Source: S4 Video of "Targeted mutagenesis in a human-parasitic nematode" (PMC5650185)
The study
The authors inject CRISPR-Cas9 components against the twitchin (muscle protein) gene unc-22 into the gonad of free-living adult females of the parasitic nematode Strongyloides stercoralis, then examine the offspring at the infective third larval stage (iL3).

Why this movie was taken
It is part of the movement tests of these offspring. It shows one larva on an agar plate, labelled "unc F1 iL3", the authors' name for first-generation larvae picked as putative unc-22 mutants; S3 Video is the wild-type counterpart. For the tracking assay, 3–5 larvae were placed on the plate in a water drop; after it dried they had 10 min to acclimate, and each was recorded for 20 s through a dissecting microscope. Single greyscale panel, no fluorescent marker. Scale bar 1 mm (lower right). No clock is printed; the clip's playback speed is not stated. In the related graphs, Cas9 and guide RNA were delivered as plasmids (target site #1); whether this larva came from those injections is not stated.

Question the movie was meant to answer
How does an unc-22-targeted larva move on agar, in speed, path and body posture?

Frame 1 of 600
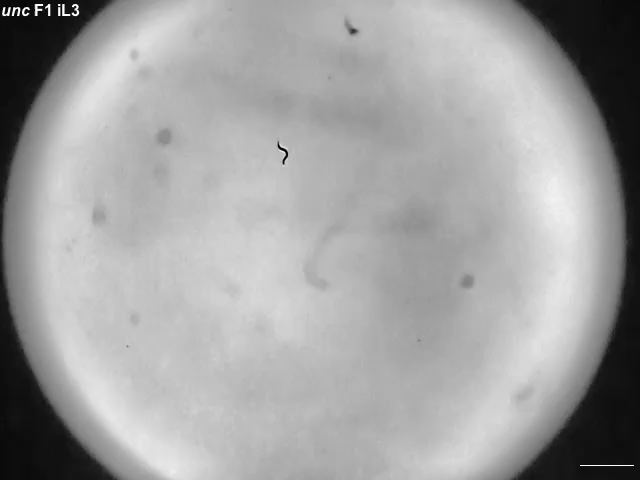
The larva is an infective third-stage *Strongyloides stercoralis*, a non-feeding, developmentally arrested stage whose job is to crawl until it meets a host's skin. Nematodes crawl with four strips of body-wall muscle, two dorsal and two ventral. Motor neurons excite one side while the opposite side relaxes, and the alternating bends travel along the body, against a pressurised cavity and stiff cuticle, pushing the animal over the agar. Each bend therefore needs muscle that relaxes on time as well as contracts. Twitchin, the giant kinase encoded by *unc-22*, sits with myosin in the sarcomere; in *C. elegans*, its loss disturbs contraction and relaxation, so muscles twitch continually and crawling suffers. The movie asks whether this putative mutant, possibly a mosaic of edited and unedited cells, shows the same defect.

At the start, the larva, about half a millimetre long, holds a shallow S, with opposite bends in neighbouring body regions. Its muscles can thus shape dorsal and ventral curves, and it is neither straight and limp nor tightly coiled. A wild-type crawler could pass through this posture too, so one frame cannot reveal twitching or progress, and head and tail cannot yet be told apart.

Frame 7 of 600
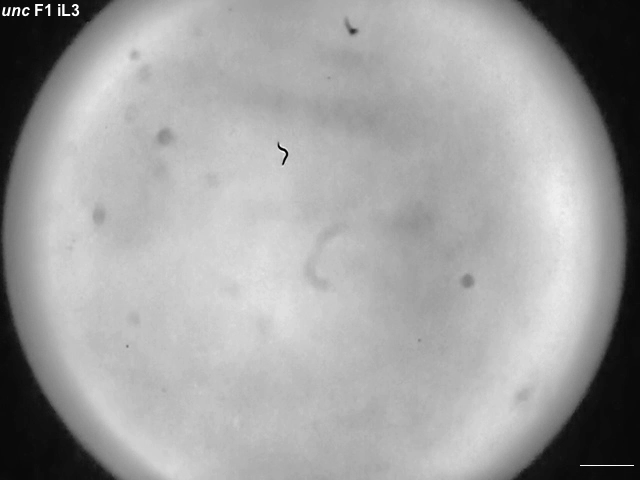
The larva's body-wall muscles are active: they reshape one end, yet the body has hardly moved across the agar. The gentle counter-curve near that end opens out, leaving it straighter and swung slightly to the side. The mid-body bend and the other end barely change. Probably the muscle that held the counter-curve lets go while the opposite side takes up the slack, so at least some of this muscle can still relax.

The change is small, covering only two or three distinct camera images, because each recorded image is held for three frames of the file. It could be the start of a normal travelling bend, a small exploratory swing of one tip, or a local relaxation that pushes the body nowhere, as might be expected if twitchin loss upset muscle timing. Telling them apart requires seeing whether a bend passes along the body and carries the larva forward. So brief an interval is weak evidence for poor crawling, and it does not show twitching.

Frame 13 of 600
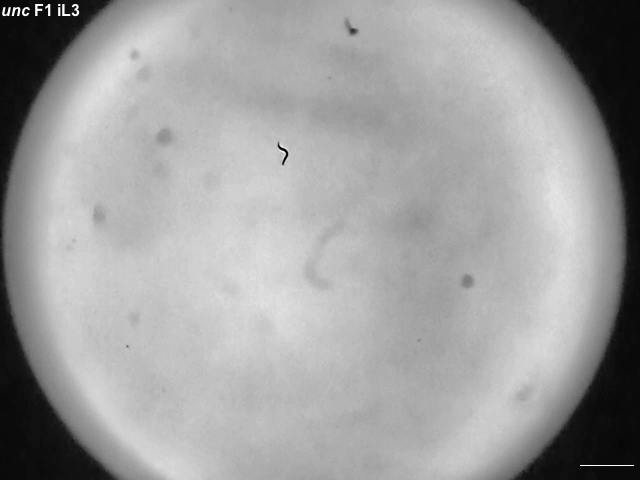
The larva now holds its posture: the mid-body bend stays at the same place along the body, both ends stay where they were, and the animal makes no measurable progress over the agar. The reshaping in the previous note has therefore stalled and has not passed along the body as a propulsive wave. That slightly weakens the reading of it as the start of a normal crawling cycle.

A still body does not mean relaxed muscle. Probably some muscle on the inside of the bend stays contracted, though the stiff cuticle's grip on the moist agar could also hold a curve passively. Poor relaxation after twitchin loss would fit, but so would an ordinary pause, which wild-type larvae may also make. No twitch is visible, although tremors within single muscle cells would be too small to see at this magnification. The interval is only six frames, too short to call the larva paralysed.

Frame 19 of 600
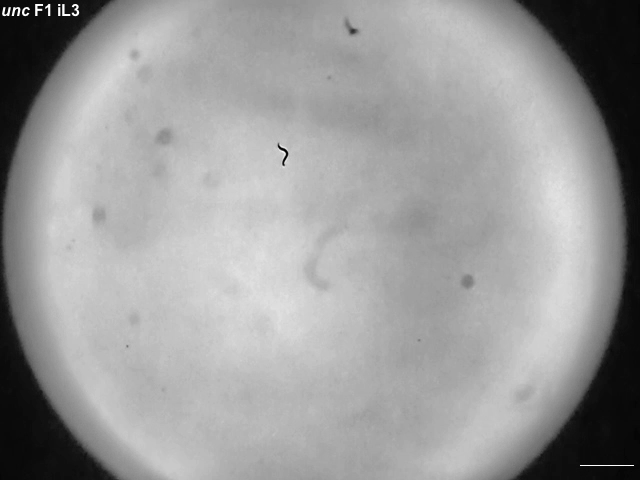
The larva's muscles are still active, but only weakly. One end gains a slight counter-curve, so the tip turns a little away from the mid-body bend, and that bend looks slightly rounder. The whole animal also shifts a few hundredths of a millimetre toward that end, about a twentieth of its length, while specks on the agar stay put. This is close to the limit of what can be resolved.

Probably muscle on the opposite side near this tip has shortened a little while the mid-body muscle eased. If so, the hold described in the last note was not a fixed contracture, and at least some muscle can still alternate between dorsal and ventral sides. The small shift could be the start of a slow crawl, but no bend has clearly travelled along the body. Weak, poorly coordinated contraction after twitchin loss would fit, as would a normal larva moving out of a pause. No twitch is visible.

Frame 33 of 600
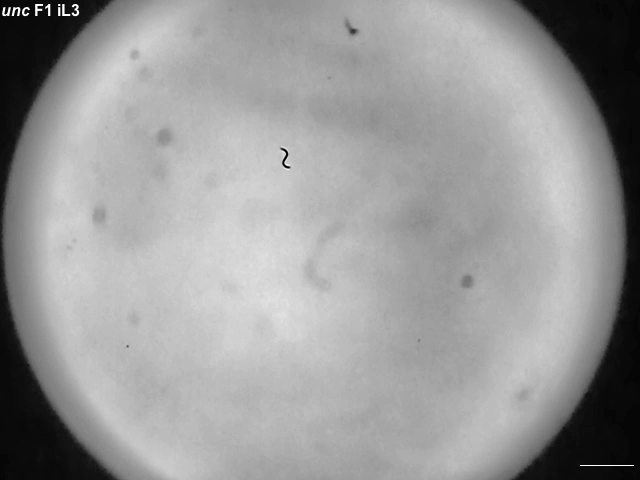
The larva is now crawling: it passes bends along its body and advances, which supports the earlier guess that the small shift was the start of a slow crawl. The slight counter-curve at the leading end deepens into a full bend over the whole interval, while the old mid-body bend comes to lie nearer the trailing end. Both bends stay at nearly the same places on the agar as the body slides through them, and both tips advance about 0.1 mm, roughly a fifth of a body length, or about 0.2 mm/s if the 600 frames span the 20 s recording.

Probably dorsal and ventral muscles are contracting in turn, with each segment relaxing in time for the next bend. The leading end is probably the head, though a reversal would look similar. Frame 13's stall is therefore better read as a pause or slow phase than a lasting failure of propagation. Neither severe paralysis nor twitching shows here, but partial or mosaic loss of twitchin remains possible.

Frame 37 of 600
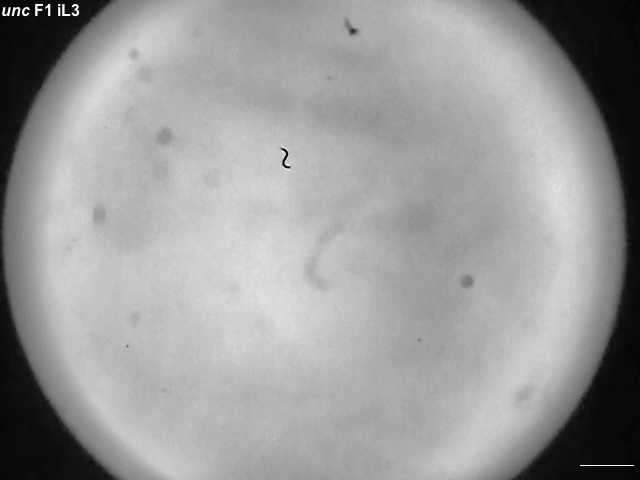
The larva holds the S-shaped posture it had just reached: its two opposite bends keep their depth and place along the body, and neither tip moves over the agar by more than about 0.01 mm, which is too small to trust. At the average pace of the previous interval it should have advanced about 0.03 mm, just enough to detect, so the crawl has probably slowed or paused.

The muscles on the inner sides of the two bends may still be holding tension, or the stiff cuticle and surface film may be keeping the shape passively. Slow-and-go crawling of this kind would suit muscle that is short of twitchin and relaxes late between bends, but four frames of stillness could equally be an ordinary lull in a normal larva. No twitch is visible, and the short crawl seen before this still argues against paralysis.

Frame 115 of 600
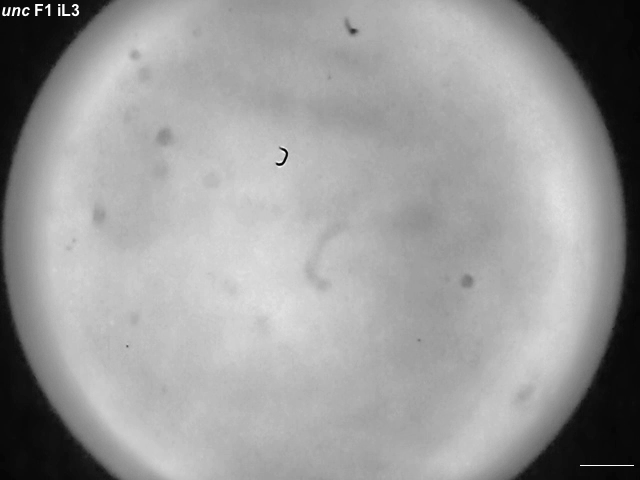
The larva leaves its pause by reversing, then changes direction again and begins a turn. After holding the S a little longer, it slides back by about 0.16 mm, a third of a body length, toward the end that had been trailing, and the bends run back toward the end that had been leading. The bend nearest the reaching tip stays almost fixed on the agar, so it comes to lie at mid-body, while the counter-bend straightens.

In the last third of the interval the slide switches back. The original leading end, now more likely the head, curls to the same side as the mid-body bend and goes in front again, the other tip is pulled in along the track by about 0.1 mm, and the body becomes a C. Probably muscle along one side is now shortened over most of the body while the opposite side lengthens, so the forward wave restarts as one deep one-sided bend instead of alternating bends.

The two movements largely cancel, and the body centre ends only about 0.05 mm from its start. In *C. elegans*, an escape from a threat runs from a pause through a reversal into a deep turn and renewed forward crawling (PMC5030097), so this order need not reflect twitchin loss. The change is smooth, with no visible twitch.

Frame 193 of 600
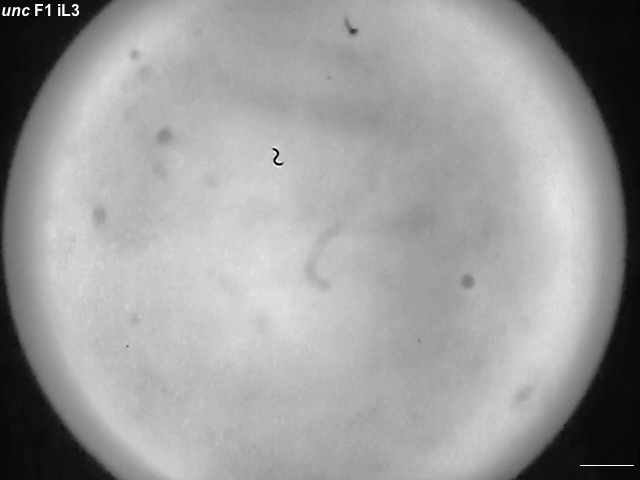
The larva uses its C-shaped bend to make a tight turn. The end that curled leads, hooking round into a U with the body bent through more than 200 degrees to one side, while the other end is drawn along almost the same curved track. The leading tip then bends the opposite way, leaving an S with the old bend now in the trailing half. Probably muscle on the inside of the C shortens first near the leading tip, then releases there as the opposite side contracts, so the bend passes backward along the body.

The trailing tip slides roughly 0.36 mm along the track, about three-quarters of a body length and faster late than early, yet the body centre shifts only about 0.1 mm because the path doubles back. In *C. elegans*, deep turns often follow reversals to set a new heading; this is probably similar, and it makes the leading end very likely the head. Such coordination argues against widespread relaxation failure, but milder or mosaic twitchin loss remains possible. No twitch is visible.

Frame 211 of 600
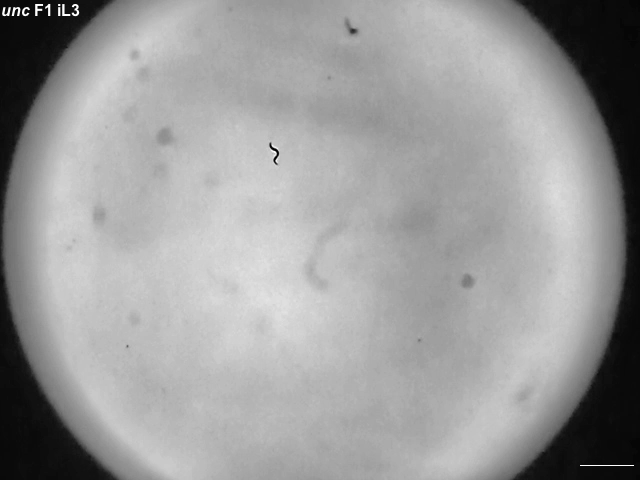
The larva comes out of its turn and crawls off on the new heading, with the same end apparently still leading. That tip advances about 0.1 mm, roughly a fifth of a body length, mostly late in the interval, and the trailing tip is drawn forward by a similar distance. The body slides through two bends that stay almost fixed on the agar, while the deep hook left from the turn opens out near the trailing end.

Probably muscle on the inside of that hook relaxes as the wave leaves the tail region, while alternating contraction farther forward pushes against the surface film. The larva can therefore turn a reorientation into forward thrust, at about the pace of its earlier short crawl. This again argues against severe failure of relaxation. Twitchin loss could still make such advances slower or shorter-lived, which one brief advance cannot show without the wild-type larva for comparison. No twitch is visible.

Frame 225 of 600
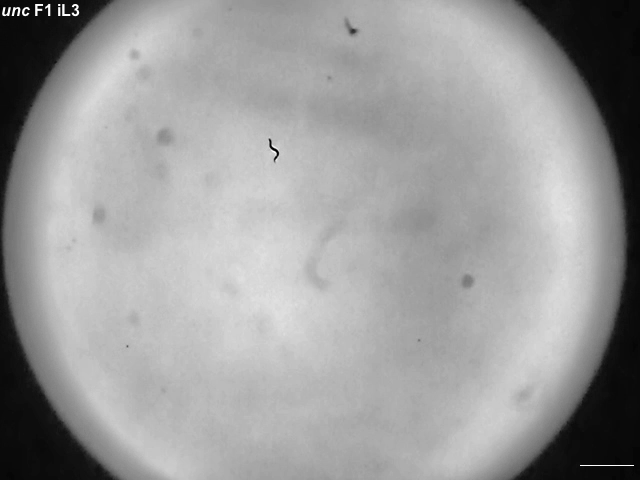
The larva keeps crawling, with the same end in front, so the run that followed the turn continues, but it begins to slow. Both tips advance by about 0.07 mm. The main bend stays almost fixed on the agar while the body slides through it, so it now sits farther back along the animal. The stretch ahead of it is longer and fairly straight, with no deep new bend yet at the tip.

Probably, as the body moves forward, successive muscle cells shorten when they enter the bend and relax when they leave it, which makes the contraction travel tailward while its place on the agar hardly changes. The average pace is roughly 0.15 mm/s on the 20 s assumption, but it falls from about 0.25 mm/s in the first half to about 0.1 mm/s in the second, as the front end fails to start a deep new bend. So the run may prove short-lived, either from weak front-end bending after twitchin loss or from a normal fall in motor drive. No twitch is visible.

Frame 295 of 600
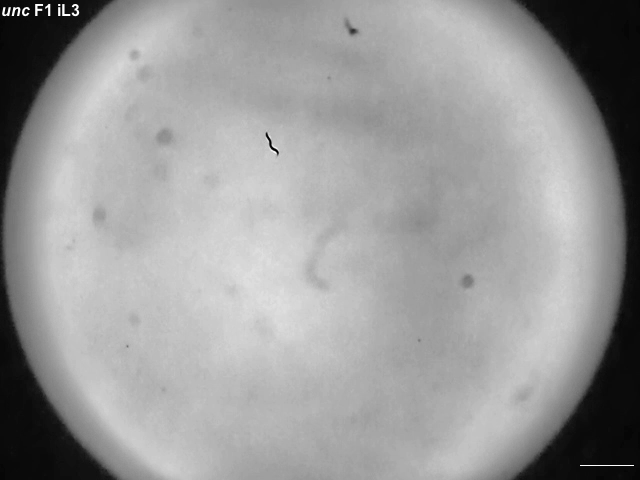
The larva keeps crawling in the same direction but much more slowly. Both tips advance only about 0.13 mm, a quarter of a body length, over 70 frames, at a fairly even 0.05–0.08 mm/s on the 20 s assumption; the average pace of the previous interval would have given roughly 0.35 mm. The rear bend still holds its place on the agar, and the trailing tip has now nearly reached it. The small hook behind it is gone, leaving a straighter body with only shallow bends farther forward.

The contraction has therefore probably almost run its course to the tail end, and muscle there is letting go. The slowing may come from the front: if neck and forebody muscles start only shallow new bends, the body has less curve to push against. Muscle short of twitchin might bend weakly in this way, but so might reduced motor drive in a normal larva. The wild-type larva in the companion movie shows no comparable slow phase: averaged over half a second, its pace stays above about 0.16 mm/s throughout, although that is one animal. No twitch is visible.

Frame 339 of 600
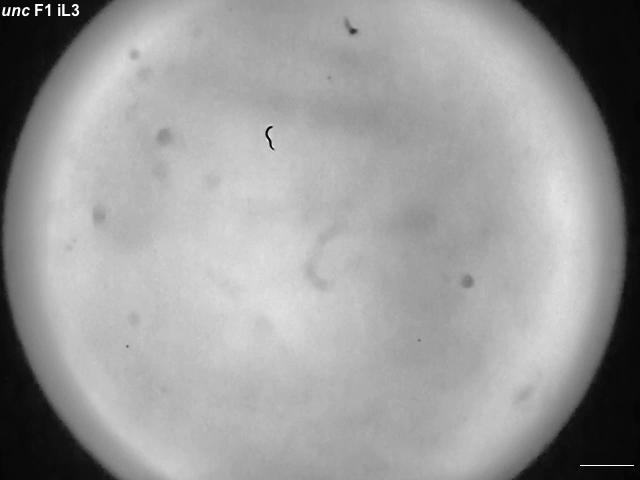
The larva's front muscles now make the deep bend that was missing, and crawling continues with what is probably still the leading end in front. Over the interval that end curls steadily from nearly straight into a rounded hook, turning the tip onto a new heading. The trailing tip slides about 0.12 mm along the track, nearly a quarter of a body length, and the sharp little bend at that end opens out.

Probably muscle on the inner side of the forebody shortens while the opposite side lengthens, and the tail muscles relax as the old wave leaves them. This weakens the last note's idea that the front can make only shallow bends. Progress is somewhat quicker than in the previous interval, yet only about half the pace of the earlier run, on the same 20 s assumption. Strong bending with modest thrust could reflect mildly reduced twitchin, or simply a normal larva steering. The curl builds smoothly, without a visible twitch.

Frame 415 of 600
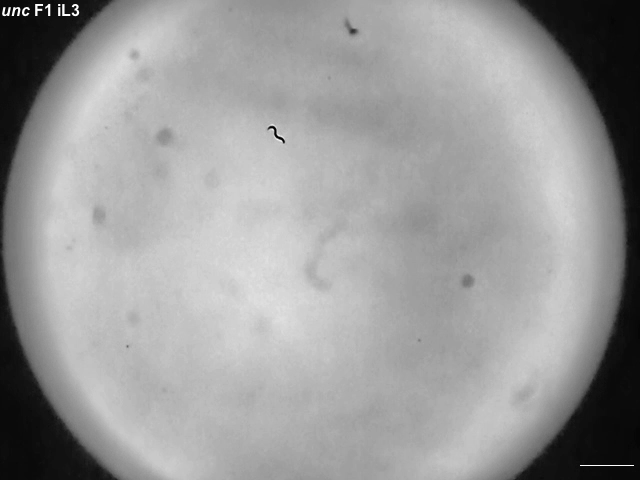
The larva carries the forebody hook into a second deep turn, then leaves it almost doubled back on its former heading. The curl rounds into a C and then an inverted U, with the leading tip swinging close to the trailing half. That tip next bends the opposite way, and the larva ends as an S with the deep bend near the trailing end. Probably the inner-side muscles shorten from front to back, each letting go as the opposite side takes over ahead of it.

The trailing tip follows the curved track for roughly 0.4 mm, about the earlier run's pace on the 20 s assumption, while the body centre shifts only about 0.14 mm. Frame 339's modest thrust was therefore not lasting. Unlike the first turn, this one follows forward crawling, with no visible reversal. Turning now limits displacement more than weak bending does. That may be local searching or altered steering from reduced twitchin; no twitch is visible.

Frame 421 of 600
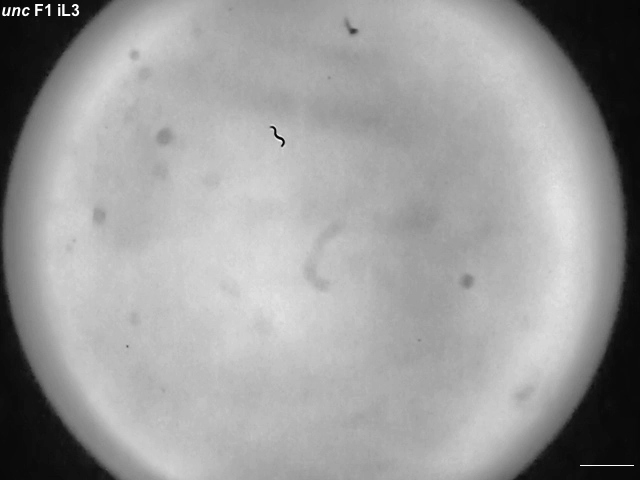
The larva drives out of its second turn and begins a new run, with the same end probably still in front. That tip advances about 0.07 mm and curves to the opposite side from the bend just behind it, while the trailing tip slides about 0.05 mm along its track and the hook there partly runs out. The shift builds steadily over the six frames.

Probably forebody muscle on one side starts the next bend just as the tail muscles let go of the old one, so the wave is renewed at the front while it finishes at the rear. As after the first turn, a deep bend leads straight into thrust. On the 20 s assumption, the pace is at least that of the earlier run and perhaps quicker, although so short a distance is measured roughly. This makes a lasting propulsive weakness less likely, but mild or mosaic twitchin loss remains possible. No twitch is visible.

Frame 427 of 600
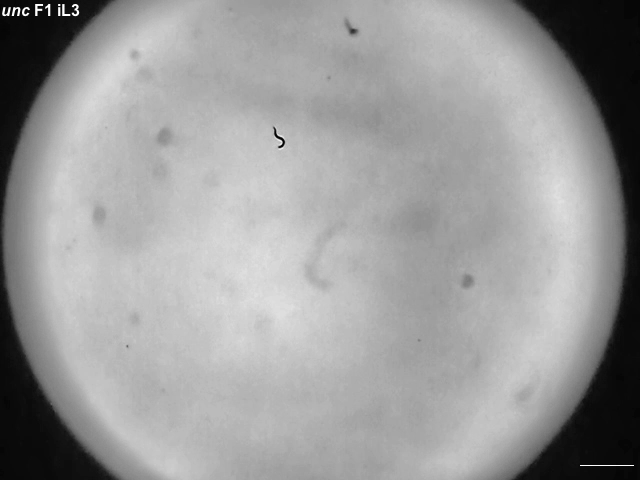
The larva keeps up its new run, and the bend that was just starting at the front is now full. The leading tip pushes past the near-fixed bend and curls round it into a rounded hook. The trailing tip slides about 0.06 mm along the track, and the last of its hook runs out, leaving that end nearly straight. Probably forebody muscle on the inner side of the new bend keeps shortening, while tail muscle finishes relaxing as the old wave leaves the body.

Over the last two intervals together, the trailing tip has covered roughly 0.11 mm in 12 frames. That is near 0.3 mm/s on the 20 s assumption, about twice the earlier run, so the higher pace suggested in the last note is supported, though distances this short remain rough. The larva's slow phases therefore probably reflect variable drive or steering more than a fixed limit of its muscle, although mild or mosaic twitchin loss is not excluded. The hook could be an ordinary crawling bend or the start of another turn. No twitch is visible.

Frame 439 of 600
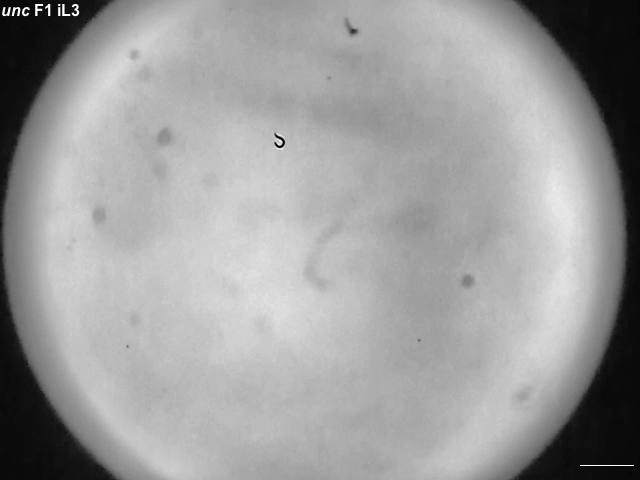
The larva turns the forebody hook into a third deep turn, so the bend left open in the last note was more than an ordinary crawling bend. The trailing tip slides steadily along the track by about 0.12 mm, a quarter of a body length, while the leading tip curls round and back. The S becomes a C open on one side, and the body centre shifts only about 0.06 mm.

Probably inner-side muscle keeps shortening from the forebody toward mid-body while the opposite side lengthens. Followed from head to tail, the curl is on the same side of the body as in the first two turns, so one muscle side has made every deep bend, while the other has made only the ordinary counter-bends between them. In *C. elegans*, deep turns are strongly biased to the ventral side (PMC5030097); here ventral and dorsal cannot be told apart, but a similar bias in the motor circuit is a likely cause. The slide remains near 0.3 mm/s on the 20 s assumption, meaning drive along the track persists while net travel stays small. Repeated deep bending could be local search, or altered control of bend depth from reduced twitchin. No twitch is visible.

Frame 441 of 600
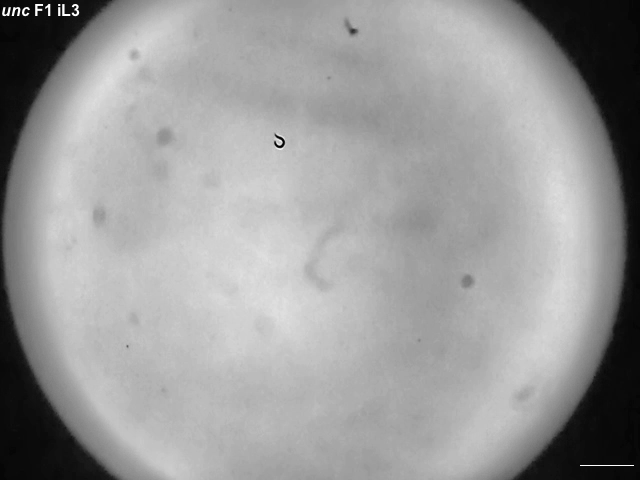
The larva is still in its third deep turn, and over these two frames the C closes at most slightly. The tip of the curl seems to come a little nearer the trailing end, while the bend keeps its place on the agar. At the recent pace the body should have slid only about 0.02 mm, so a shift this small fits continued movement along the track but is too close to the limit of resolution to measure speed or show a pause.

Probably the inner-side muscle of the forebody and mid-body is still shortened, with the opposite side stretched. No counter-bend has appeared at the leading tip, the step that ended the two earlier turns, so whether this muscle lets go on time remains open. The interval adds no evidence for or against reduced twitchin, and no twitch is visible.

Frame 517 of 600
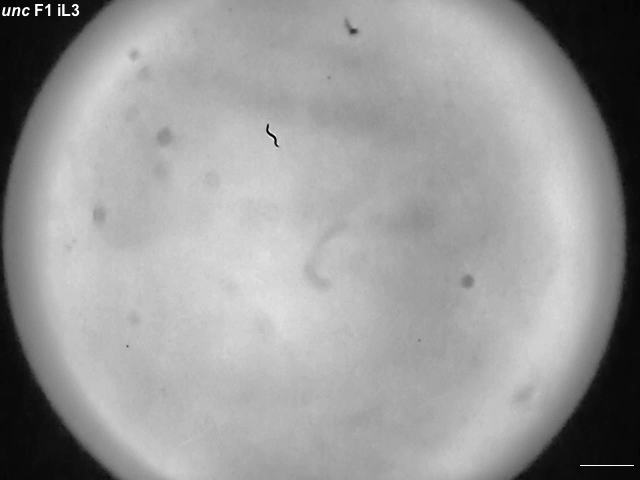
The larva carries its third deep turn into a nearly closed ring, then unwinds it into a new run, so the muscle whose release was left open does let go. The leading tip meets the trailing end, passes outside it and bends outward the opposite way. The body then follows it out along the side of the former ring as a shallow S, with the thin trailing tip last to leave. Throughout, the bends run away from the leading end and the trailing end is drawn round the ring, so this is a forward exit, not a reversal out of the coil.

Probably inner-side contraction spreads to most of the body, bending it through about 260 degrees, then ends from front to back as opposite-side muscle takes over ahead of it. The trailing tip covers roughly 0.4 mm of track, about 0.15 mm/s on the 20 s assumption, and the larva is slowest while the ring is closed; the body centre shifts only about 0.2 mm. The recent burst was therefore brief. Tight coiling could reflect altered bend control from reduced twitchin or normal searching; orderly uncoiling argues against a locked contraction. No twitch is visible.

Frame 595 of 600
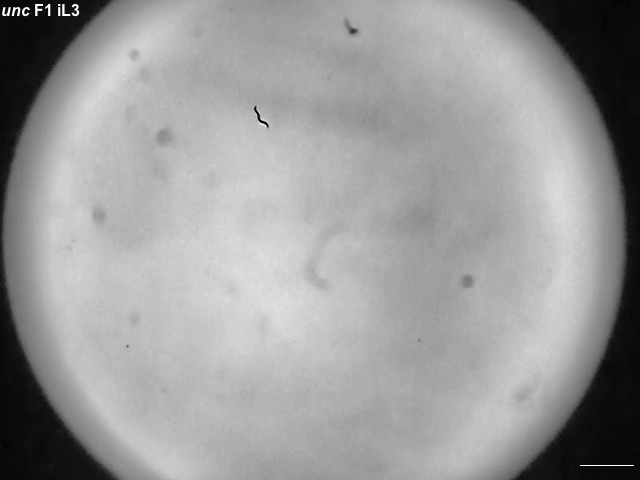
The larva turns its exit from the ring into a sustained run, almost free of turning. After barely moving at first, it advances steadily. The leading tip swings to one side, then the other, each new bend comes to lie farther back along the body, and the trailing tip follows nearly the same track. Probably dorsal and ventral muscles alternate from front to back, each side relaxing as its opposite shortens.

Both tips and the body centre move about 0.4 mm, nearly a full body length and roughly 0.15–0.17 mm/s on the 20 s assumption. The pace along the track is like that of earlier runs, but far more of it becomes net travel because bends alternate instead of deepening into a loop. Pauses and turns therefore limited displacement earlier, in addition to crawling speed. No twitch is visible. In *C. elegans*, *unc-22* twitching is easily seen under a dissecting microscope (PMC9935820), and in *Strongyloides* mutants nicotine exaggerates it (PMC6646703). At this low magnification, with about ten distinct images per second, small or fast twitches could still be missed, so mild or mosaic twitchin loss remains possible.

